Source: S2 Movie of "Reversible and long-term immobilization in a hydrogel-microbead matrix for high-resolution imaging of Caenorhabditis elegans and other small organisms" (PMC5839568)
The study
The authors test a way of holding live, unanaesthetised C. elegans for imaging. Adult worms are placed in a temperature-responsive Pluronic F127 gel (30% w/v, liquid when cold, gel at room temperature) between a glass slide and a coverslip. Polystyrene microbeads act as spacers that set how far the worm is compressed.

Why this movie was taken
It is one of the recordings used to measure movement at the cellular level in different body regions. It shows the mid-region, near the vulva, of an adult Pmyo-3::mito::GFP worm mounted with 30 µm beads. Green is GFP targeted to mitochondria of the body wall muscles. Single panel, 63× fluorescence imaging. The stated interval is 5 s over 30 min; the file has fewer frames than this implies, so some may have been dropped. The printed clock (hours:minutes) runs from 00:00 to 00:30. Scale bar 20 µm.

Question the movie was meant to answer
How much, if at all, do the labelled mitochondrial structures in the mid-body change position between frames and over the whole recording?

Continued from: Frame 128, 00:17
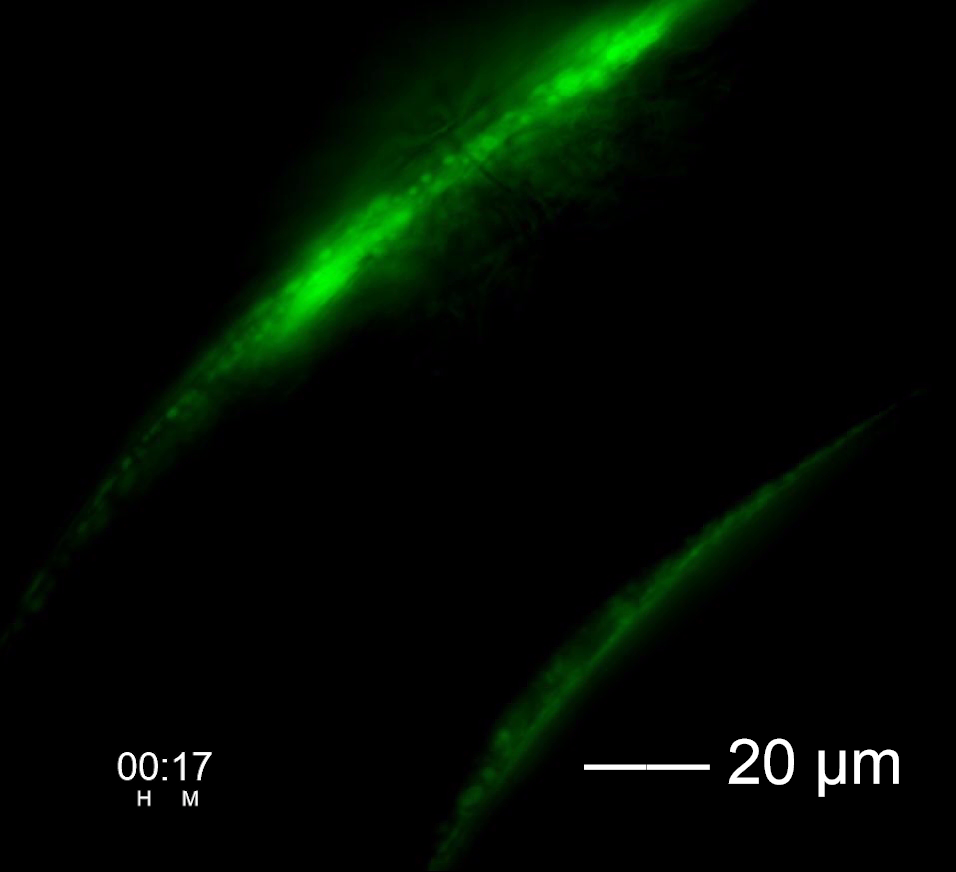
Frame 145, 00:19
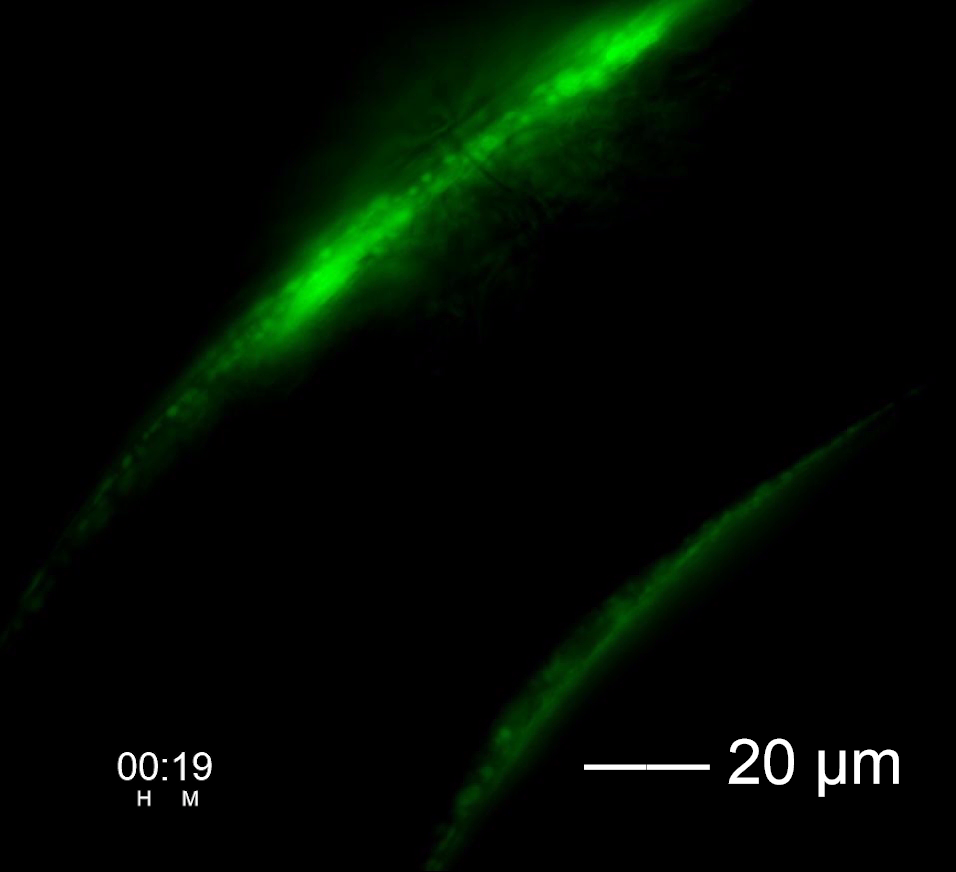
The muscle stays held for two more minutes, then the flank opposite the probable vulva jumps inward for a third time at about 00:19. In a single image interval its middle and upper parts shift 0.3-0.5 µm toward the body interior, and the thin end dims with it. The vulva-side band does not shift the same way; if anything it moves inward by about a tenth of a micrometre, so the two flanks approach each other slightly and the worm is not sliding.

The three moves are separated by about 6.5 and 7.5 minutes. That is far slower than the roughly one-minute defecation rhythm of well-fed worms (PMC4657007), though confinement without food might slow it. Each gonad arm of a fed adult makes an oocyte about every 10 minutes (PMC5142809), so ovulation or embryo movement is another candidate; nothing labelled here reports either. A repeated focus correction is also possible.

Resolvable mitochondria show no obvious swelling, clumping or break-up after nearly 20 minutes, but matrix-targeted GFP reports position, not membrane potential or ATP output. The cleft shows no sustained opening.

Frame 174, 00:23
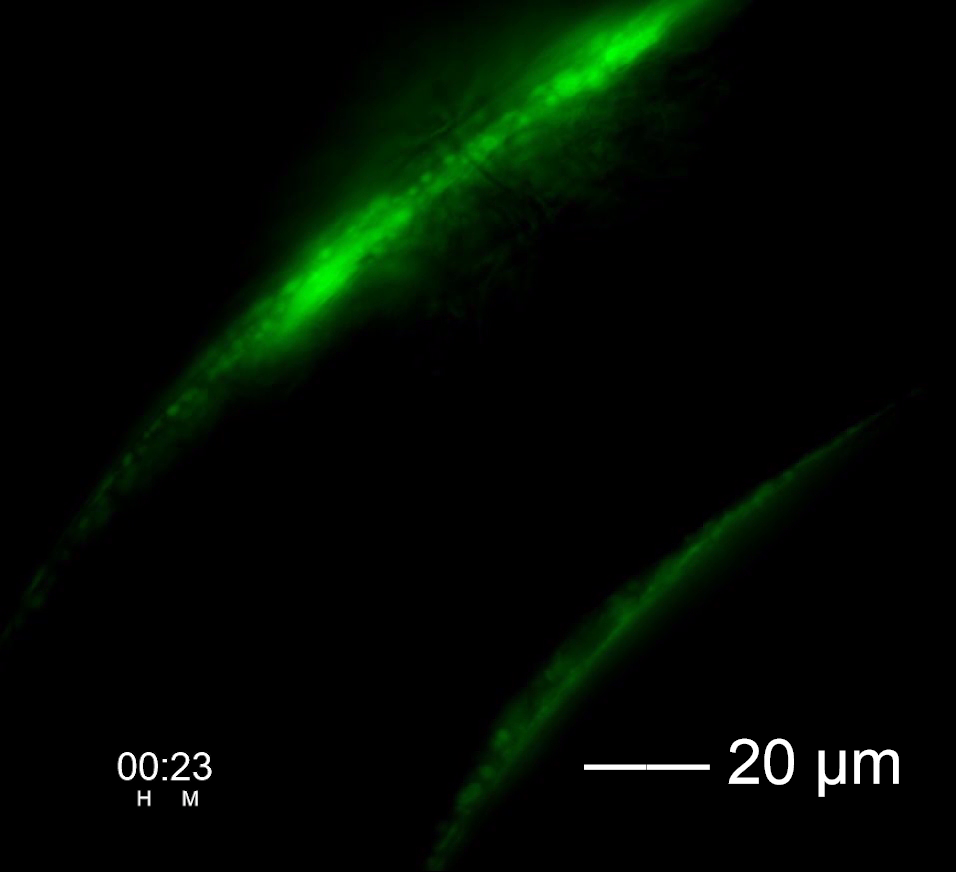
The opposite flank relaxes again, but this time incompletely, and the vulva-side muscle now also changes. The middle of the opposite band returns most of the way over about two minutes, while its thin end stays roughly 0.3 µm further inward and dimmer than before the third move. The prominent granule near the broad end, carried along the band and brightened as that move developed, drifts back and dims slightly, which fits a change in the position or depth of that flank and not mitochondrial loss.

In the vulva-side band, mitochondria in the tapered end shift lengthwise toward the vulva by about 0.6 µm between 00:19 and 00:23. The shift falls to 0.1-0.2 µm beside the cleft, so this stretch of muscle shortens by well under 1%. Slight residual muscle tone or slow settling of that part of the body could do this; the gradual onset makes a single twitch unlikely, and a tilt of the tissue could contribute.

The cleft shows no sustained opening. The quiet spell now slightly exceeds the typical pause between egg-laying bouts, but pauses vary widely, so this only weakly favours suppression by confinement.

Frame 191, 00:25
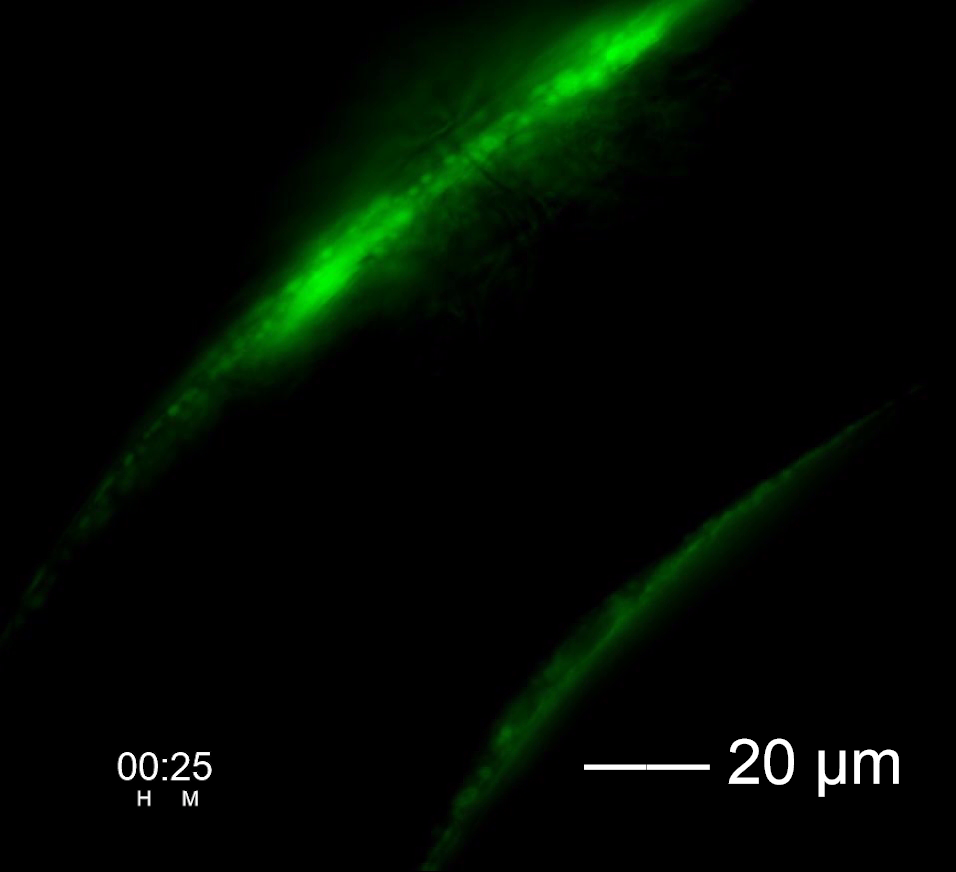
The muscle is steady for most of this interval, then the opposite flank moves inward for a fourth time at about 00:25, six minutes after the third. Within one or two images the band's middle and thin parts shift roughly 0.2-0.5 µm toward the interior, its broad end moves lengthwise by about 0.6 µm, and the prominent granule there moves the other way along the muscle. Their separation grows by about 0.8 µm, so the mitochondria spread locally instead of crowding, which fits poorly with contraction of this piece of muscle. The beaded row beside the cleft keeps its spacing and shifts no more than about 0.2 µm, inward.

These brief displacements show that something still moves in the body, or that the focal depth steps, while locomotion remains blocked. Sleep-like quiescence could add to the stillness between them, but in other work adults partly immobilised in narrow channels had bouts averaging only 1.3 minutes (PMC6834590), too short to explain the whole hold. Gel and compression probably dominate. The cleft shows no sustained opening.

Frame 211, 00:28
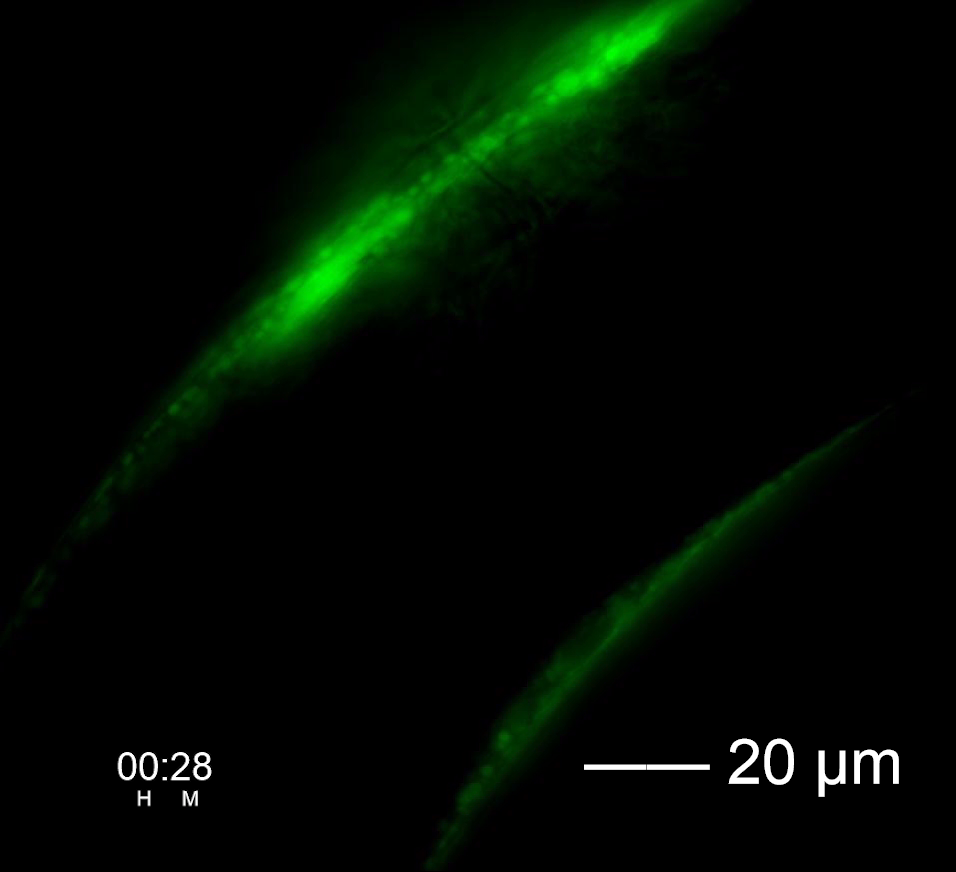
The opposite flank relaxes after its fourth inward move, while one mitochondrion near its broad end ends up in a new place. The middle of the band returns most of the way over about two and a half minutes; the thin end stays inward and dim. The prominent granule, paired with a fainter neighbour while displaced, becomes rounder and clearer from about 00:27. It moves back outward by about 1 µm and overshoots its position before the move by a few tenths of a micrometre.

Its distance from the next granule along the muscle falls from about 7.1 to 6.0 µm, against 7.2 µm at the start, whereas the next pair keeps its spacing. The change is therefore local and does not look like shortening of the whole muscle. The organelle may be shifting within the soft belly of the cell, perhaps pressed outward by gut, gonad or eggs; alternatively, a different part of the same mitochondrion may have come into focus.

The beaded row beside the cleft does not follow, so the worm is not sliding. The inward fibres vary only in texture and the cleft shows no sustained opening.

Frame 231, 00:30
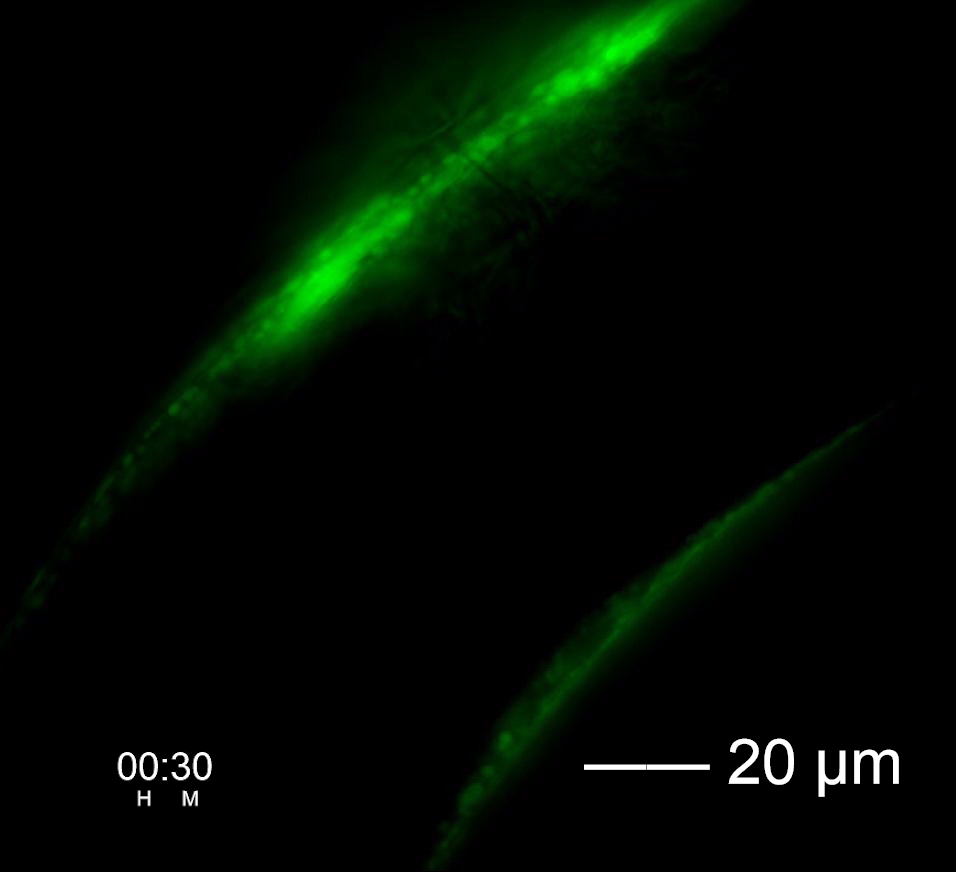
The body wall muscle holds through the final two and a half minutes, with no fifth inward move and no bend or roll. Beside the probable vulva, the beaded mitochondria and closed cleft keep their places. In the opposite band the prominent granule stays in its new position, about 1.5 µm closer to the cuticle than at the start, and the band's middle settles to within a few tenths of a micrometre of its first place.

Over 30 minutes, then, most mid-body mitochondria end within about 0.7 µm of where they began, small beside the roughly 70 µm between the bands. The exceptions are that granule and four reversible inward moves of the opposite flank, at about 00:05, 00:12, 00:19 and 00:25. Gel and compression probably hold the cuticle, and the muscle's attachments through the hypodermis steady the organelles inside, while softer internal tissue can still push or pull locally.

This is evidence of positional stability near a micrometre, not of silent or healthy muscle. Blocked contraction, quiescence and twitches between images cannot be separated here, and without recovery after release, the movie alone does not show how well the worm tolerates the mount.

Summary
Body wall muscle bends *C. elegans* by contracting against a cuticle to which it is anchored through the hypodermis. Mitochondria packed beside the contractile lattice therefore report mainly where that muscle is. In this unanaesthetised adult, gel and compression probably resist bending at the cuticle, which in turn steadies the muscle. From 00:00 to 00:30 the two labelled bands, probably the ventral and dorsal muscles, kept their curvature and roughly 70 µm separation, with no bending wave, roll or lengthwise slide of the whole worm.

The hold was not perfectly still. At about 00:05, 00:12, 00:19 and 00:25 the flank opposite the probable vulva jumped inward by 0.2-0.5 µm within about 16 seconds, then relaxed over one to two minutes or more; after the third move its thin end stayed slightly inward. The vulva-side band edged inward by about 0.1 µm, so the mid-body seemed to narrow. From 00:19 to 00:23 the vulva-side band's tapered end crept about 0.6 µm toward the vulva and stayed there. One mitochondrion in the opposite band ended about 1.5 µm nearer the cuticle. The cleft showed no sustained opening. Position alone cannot distinguish quiet muscle from muscle straining against the mount.

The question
The labelled structures move very little. Between successive images, about 8 s apart, most regions shift by less than 0.1 µm; the largest single step is about 0.6 µm, near the broad end of the opposite band at 00:25. Comparing 00:00 with 00:30, mitochondria beside the vulva end within 0.2 µm of their start, the tapered end of the same band within about 0.7 µm, and most of the opposite band within 0.5 µm. The single granule that moved about 1.5 µm is the largest net change found, although its identity and focus are less certain.

The movie answers the whole-recording part clearly at the micrometre scale. It answers the frame-to-frame part for movements that last 8 s or more; shorter twitches and movements in depth remain unresolved, and video compression may hide the smallest shifts.

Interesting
1. The four inward moves of the opposite flank recur every 6 to 7.5 minutes, with a fast onset and slow return. Gut emptying, ovulation or embryo movement, or a contraction elsewhere could briefly lower internal pressure. The displacement is certain and a whole-worm slide is excluded, because the flanks approach each other, but a focus step followed by drift is not. Brightfield imaging of gut and gonad with fast z-stacks would test it.

2. The opposite band's thin tip loses more than half its signal, against roughly 5-25% for most other muscle regions. It drops at the inward moves and partly recovers after the second, so depth or position of the flank matters more than bleaching. The dimming is certain, its cause less so. A second, stable cuticle marker would separate these.

3. Resolvable mitochondria show no obvious swelling or fragmentation by 00:30. Muscle may tolerate this confinement without gross mitochondrial stress. Confidence is moderate for gross shape and low for function. Membrane-potential and ATP sensors, unmounted controls, and crawling after release would test it.

